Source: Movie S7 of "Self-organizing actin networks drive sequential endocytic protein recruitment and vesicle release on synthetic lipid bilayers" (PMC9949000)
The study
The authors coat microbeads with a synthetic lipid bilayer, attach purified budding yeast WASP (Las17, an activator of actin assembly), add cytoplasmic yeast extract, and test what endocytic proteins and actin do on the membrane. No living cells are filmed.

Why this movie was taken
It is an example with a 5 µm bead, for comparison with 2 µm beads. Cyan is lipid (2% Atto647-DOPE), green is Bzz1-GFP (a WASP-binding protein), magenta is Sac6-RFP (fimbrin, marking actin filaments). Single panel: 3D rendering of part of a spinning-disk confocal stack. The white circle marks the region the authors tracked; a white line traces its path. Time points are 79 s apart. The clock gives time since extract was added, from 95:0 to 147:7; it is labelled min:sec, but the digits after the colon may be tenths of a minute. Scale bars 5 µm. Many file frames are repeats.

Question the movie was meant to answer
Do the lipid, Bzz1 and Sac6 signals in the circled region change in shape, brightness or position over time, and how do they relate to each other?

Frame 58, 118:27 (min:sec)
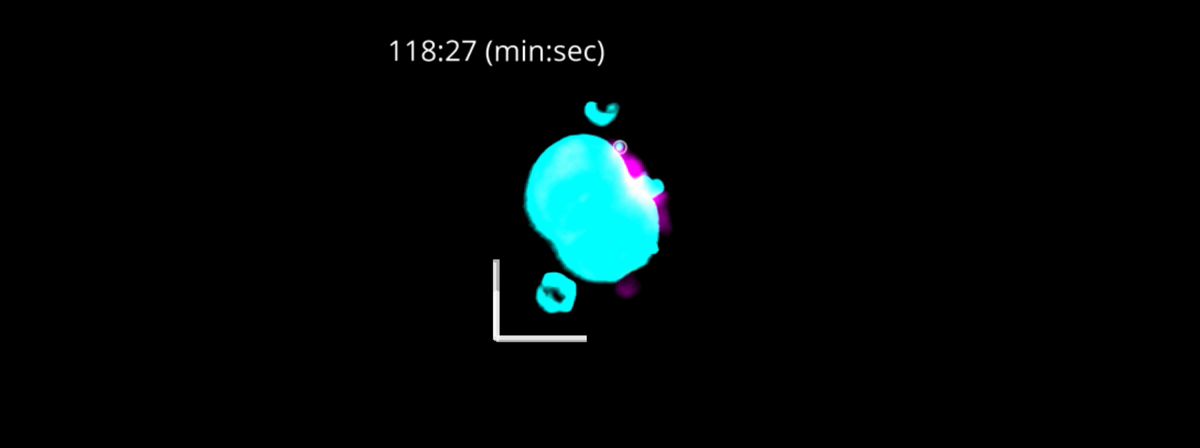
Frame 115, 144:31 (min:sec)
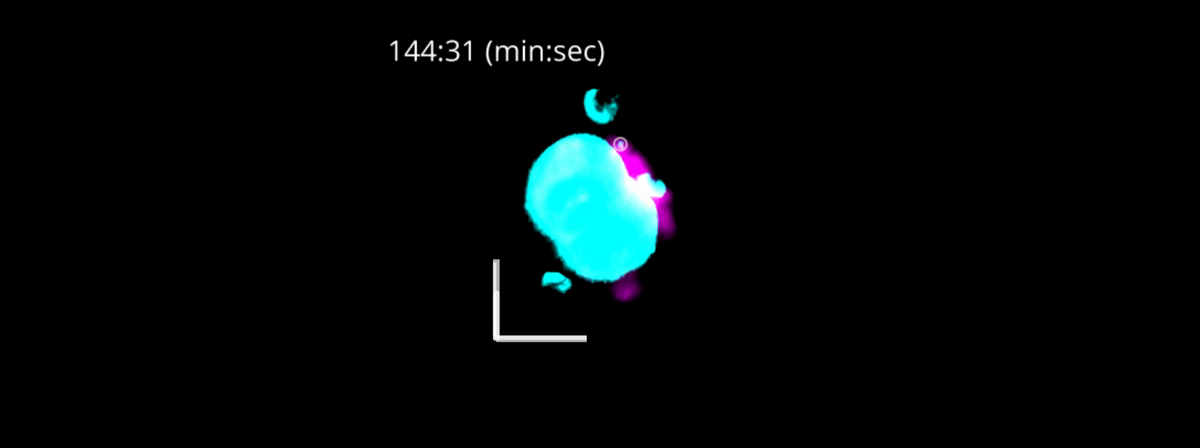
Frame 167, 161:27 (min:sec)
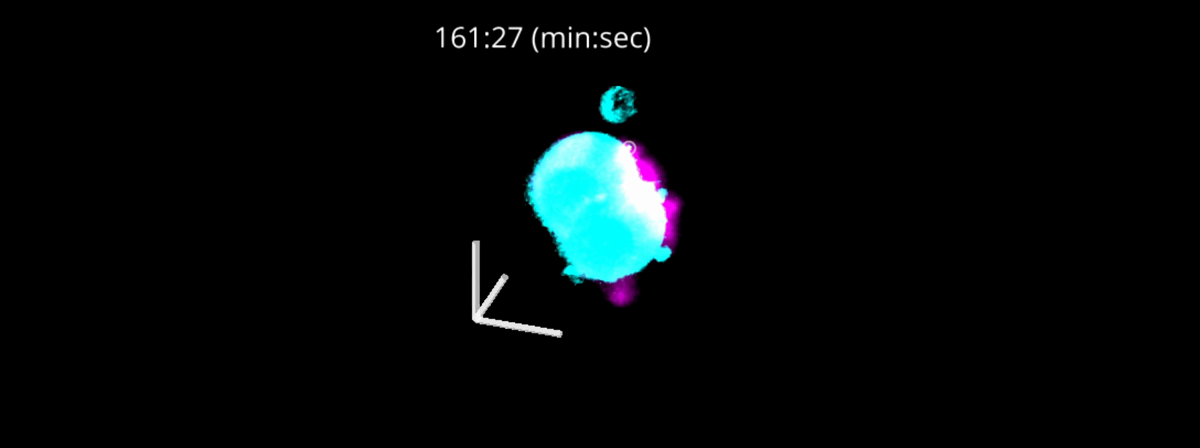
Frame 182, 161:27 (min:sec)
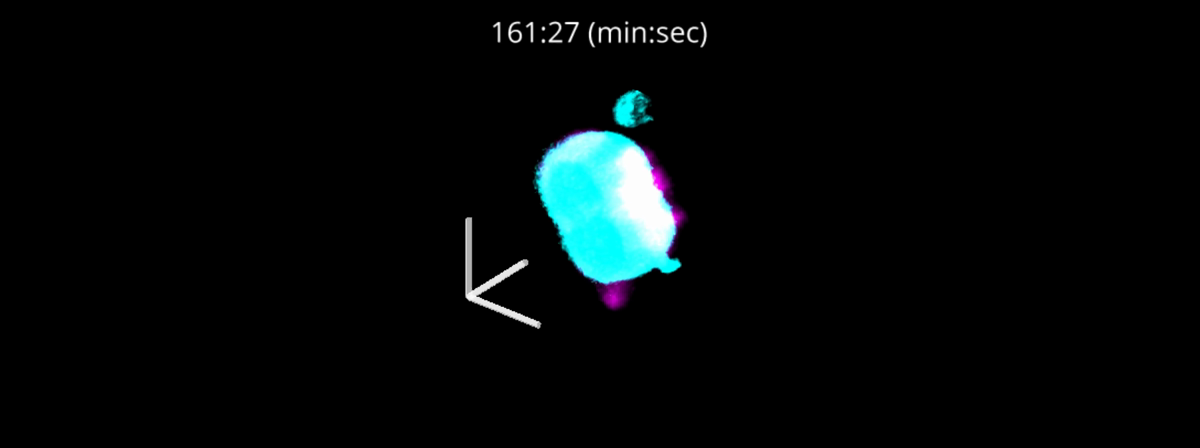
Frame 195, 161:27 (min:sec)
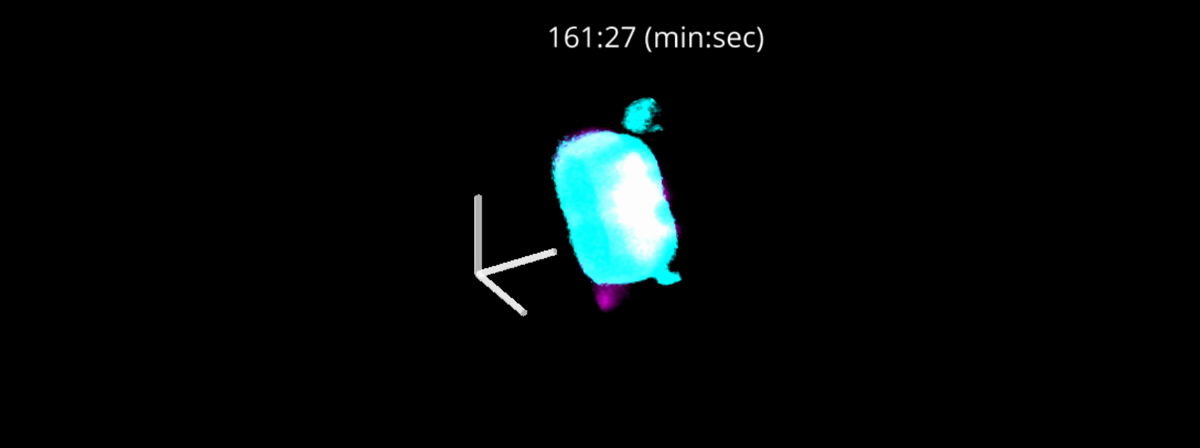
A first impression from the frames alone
Lipid protrusions sit at the edges of the actin network or in gaps between patches, not in its thickest part. Seen: from about 105 min each lipid protrusion on this flank borders a Sac6 patch. The thickest part of the upper cap, between circle and bulge, and the far-end patch carry no resolvable lipid. Known: in yeast endocytosis the actin network surrounds and moves a central invagination, so lipid under the densest actin might be expected. Inference: a growing crosslinked network may clamp or load the bilayer beneath it while excess membrane escapes, or is sheared out, at margins where load changes. Alternatively lipid inside thick caps is too dim, or lipid defects present beforehand set where the network splits. The lower bump is the weakest case because rotated views place it at another depth from much of the Sac6.

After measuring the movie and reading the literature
Membrane bulges at actin edges: no rule shown
Of three membrane protrusions on one bead pair, one sits at the end of the actin cap, as the paper's own figure shows, one has an actin-poor tip but a base that becomes covered by bright actin, and one first appears about a micrometre from any substantial actin, so a rule that bulges form at actin edges is not established.

The test that the claim most needs, whether lipid protrusions prefer actin edges over random positions, cannot be run: there are three protrusions on one bead pair, with saturated lipid. One of three fits clearly, one in part, and one did not fit when it appeared.

The circled vesicle lies at the end of the Sac6 cap, 1.2-2.0 µm from the brightest Sac6. Figure S4, middle row, shows this event in separate channels and confirms that the file is Movie S7.

The cleft bulge looks, in the merge, as if it sits in a gap between two magenta caps. In red alone there is one band; 61-100% of the brightest Sac6 projects within the lipid outline and turns white. The gap is therefore partly colour addition, but not wholly: the outer contour of Sac6 is truly notched there, and the bulge tip stays Sac6-poor, mean R 5-8 through frame 75, while reaching 0.8 µm. Lipid does not hide red. The base is Sac6-poor in frames 1-7, ordinary for Sac6-bearing rim in 13-51, and bright later. Both bulge and nearby Sac6 are present at the first frame, so their order is unknown.

The first reader was also right that the part of the cap reaching farthest outward, between bulge and circle, shows no lipid (a check plot). With the lipid display clipped, this cannot be read as true absence.

The lower bump appears 0.8-1.0 µm from substantial Sac6 and borders it only by frames 131-151; rotated views show a stalked knob clear of the main band.

Elsewhere, S3 has a vesicle at a tail tip, S4 beside one, S5 and S6 have the bud on a Sac6 spot, and S8 moves from beside the patch to inside it: one of five like the finding, two against, two unclear, all selected examples. Figure S3A shows a tubule along a cap flank, a fair lead that the text does not discuss.

What is seen is a mixed set of positions. Clamping, shear or membrane escape is untested; nothing here measures force, tension or lipid flow. The most likely account is several unrelated protrusions and one cap growing beside and around them, but this too is inference. The clear edge case is already pictured by the authors. Actin at the perimeter of clathrin structures (PMC9576739) is the nearest outside work, at another scale. Raw, unsaturated whole-bead stacks, with a random-position test, would decide.

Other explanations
(a) Clamping or shear, with membrane escaping at margins (about 10%). For: circled spot; Sac6-poor bulge tip in a notch; no visible lipid at the cap's thickest outward part; Figure S3A tubule on a cap flank with dim bilayer beneath. Against: lower bump starts away from Sac6; bulge base later under bright Sac6; S5 and S6. No force, tension or lipid-flow measurement exists.
(b) Ordinary endocytic pulling (about 20%; likeliest for the circled spot). For: the authors' 37 events and the scWASP and LatA controls. Against, for the bulge: its tip extends to 0.9 µm while Sac6-poor.
(c) Attached debris or a small vesicle or bead fragment (about 15%), for bulge or lower bump; not excluded.
(d) Lipid inside the caps lost by display clipping: not excluded, and it removes the force of 'no lipid in the thick cap'.
(e) Lipid hiding red and faking the notch: unlikely; R reads 253 under saturated lipid and crosses smooth rim without a step.

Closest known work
Nearest, opened: PMC9949000 (source). Same assay, and its Figures S3A and S4 already show lipid at cap margins; what it does not state is any preference for edges. What is left as new is only an untested suggestion of such a preference.
PMC9576739 (opened, passages): branched actin at the perimeter of clathrin structures, pushing on edges. Bud beside actin is similar; scale (about 100 nm), clathrin and living mammalian cells differ.
PMC5915599 (opened, passages): membrane actin domains in vesicles bend membrane outward or inward by capping protein level; deformation at the domain, not reported at its rim in the passages read.
PMC6086932 (abstract): WASP ring at yeast sites. PMC12029034 (abstract): boundary lipid-flow tubulation model. PMC10235984, the PNAS version, not available.

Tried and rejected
'Bulge base is Sac6-poor': true in frames 1-7 (R 8-26), not later. 'Lipid masks red': rejected. 'The gap is wholly a colour artefact': rejected, since a notch in Sac6 height is real. Rim angles in the cleft are distorted, so a check is used only for notch and cap height. Bzz1 could not be separated from lipid in the rendered green channel. In-circle red includes some circle graphics and is used only roughly. Random-position test not possible with three protrusions.

